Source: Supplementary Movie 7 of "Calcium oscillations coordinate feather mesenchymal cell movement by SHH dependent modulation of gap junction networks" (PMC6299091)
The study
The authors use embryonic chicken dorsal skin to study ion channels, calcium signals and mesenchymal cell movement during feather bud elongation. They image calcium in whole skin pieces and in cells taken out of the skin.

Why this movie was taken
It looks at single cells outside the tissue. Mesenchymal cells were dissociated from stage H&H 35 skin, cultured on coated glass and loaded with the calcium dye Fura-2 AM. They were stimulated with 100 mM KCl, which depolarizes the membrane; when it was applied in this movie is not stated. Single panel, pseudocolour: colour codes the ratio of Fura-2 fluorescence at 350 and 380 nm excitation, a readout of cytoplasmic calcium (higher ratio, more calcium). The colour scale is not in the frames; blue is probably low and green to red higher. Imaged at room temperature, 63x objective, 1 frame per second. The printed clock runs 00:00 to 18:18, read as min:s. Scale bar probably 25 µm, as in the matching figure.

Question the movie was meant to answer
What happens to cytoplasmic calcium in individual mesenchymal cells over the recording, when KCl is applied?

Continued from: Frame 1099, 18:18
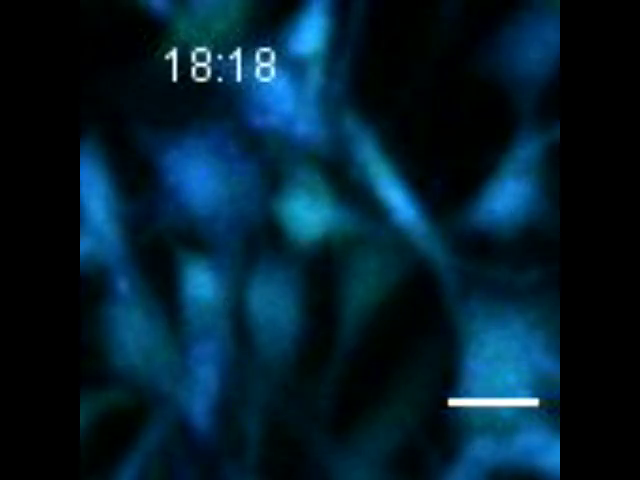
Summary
Dissociated mesenchymal cells set cytoplasmic calcium by balancing entry and store release against pumps and exchangers. Before any stimulus mark, most cells made a slow, broadly parallel calcium rise that peaked at about 01:05 to 02:15, most near 02:00, and then declined over minutes. A second group, the dim cell below the spindle, the spindle and the broad cell near the scale bar, rose one after another and peaked between about 03:45 and 04:45. The cell beneath the upper edge also made a brief transient at about 04:25.

KCl was marked four times, at 08:20, 10:50, 13:20 and 15:50, for about ten seconds each. Each time the same cells, notably the lower-left cell, the cell beneath the upper edge and the far-corner cell, raised calcium within about two seconds and lost half of the rise in roughly 6 to 14 seconds. Other cells, such as the dim cell below the spindle, the broad cell near the scale bar and the central cell, fell to a low about 12 to 20 seconds after onset and then recovered; the fall after 10:50 was longer. Most cells ended at a lower ratio than at 02:00, possibly with baseline drift.

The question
The movie answers it for this field: cells differ in their response to KCl. Strong responders rise fast and transiently at all four applications, several cells rise modestly, and others rise little and then dip below their earlier level. Repetition in the same cells, with similar size and timing, supports depolarization-driven calcium entry, probably through voltage-gated channels. In the study's companion recording of the same cell type, KCl with the blocker nitrendipine gave no rise and calcium fell, while KCl alone gave rises before and after, which strengthens this reading. This movie itself does not identify the route, exclude flow or osmotic effects, or show directly when KCl was washed out. Without a scale, it gives no calcium concentrations, and one field cannot establish the fraction of responders.

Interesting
1. Calcium rises without a marked stimulus come in two forms: slow ones shared by neighbouring groups of cells, and brief ones confined to single cells, at about 04:25 and 17:08. The two brief transients belong to KCl-sensitive cells, whereas the central, tapered and spindle cells with large slow rises respond weakly. Voltage-gated entry may dominate in the first and store-linked entry in the second. The events are clear; the mechanism is a guess. Test with calcium-free medium, store depletion and channel blockers, cell by cell, and with a gap junction blocker for the shared rises.

2. Weak responders fall and then recover after every KCl mark. Depolarization may reduce the drive for store-operated or leak entry, with repolarization restoring it; the authors suggest a similar inhibition of CRAC channels for their nitrendipine recording, and in photoreceptors store-operated entry grows with hyperpolarization (PMC2725299). I am confident of the pattern, less of the cause. Test with simultaneous voltage and calcium imaging, an osmolarity-matched control and store-operated channel blockers.

3. The dim cell at the upper edge climbs in place to a very high ratio at about 10:36 to 10:44, before the second KCl mark, starts down at about 11:40 and declines most of the way to its starting level by the end. It keeps its outline and much of its dye, so a calcium overload with slow recovery fits better than a loose or ruptured cell; its timing argues against KCl. The cause is unknown. Test with a viability dye and transmitted light.

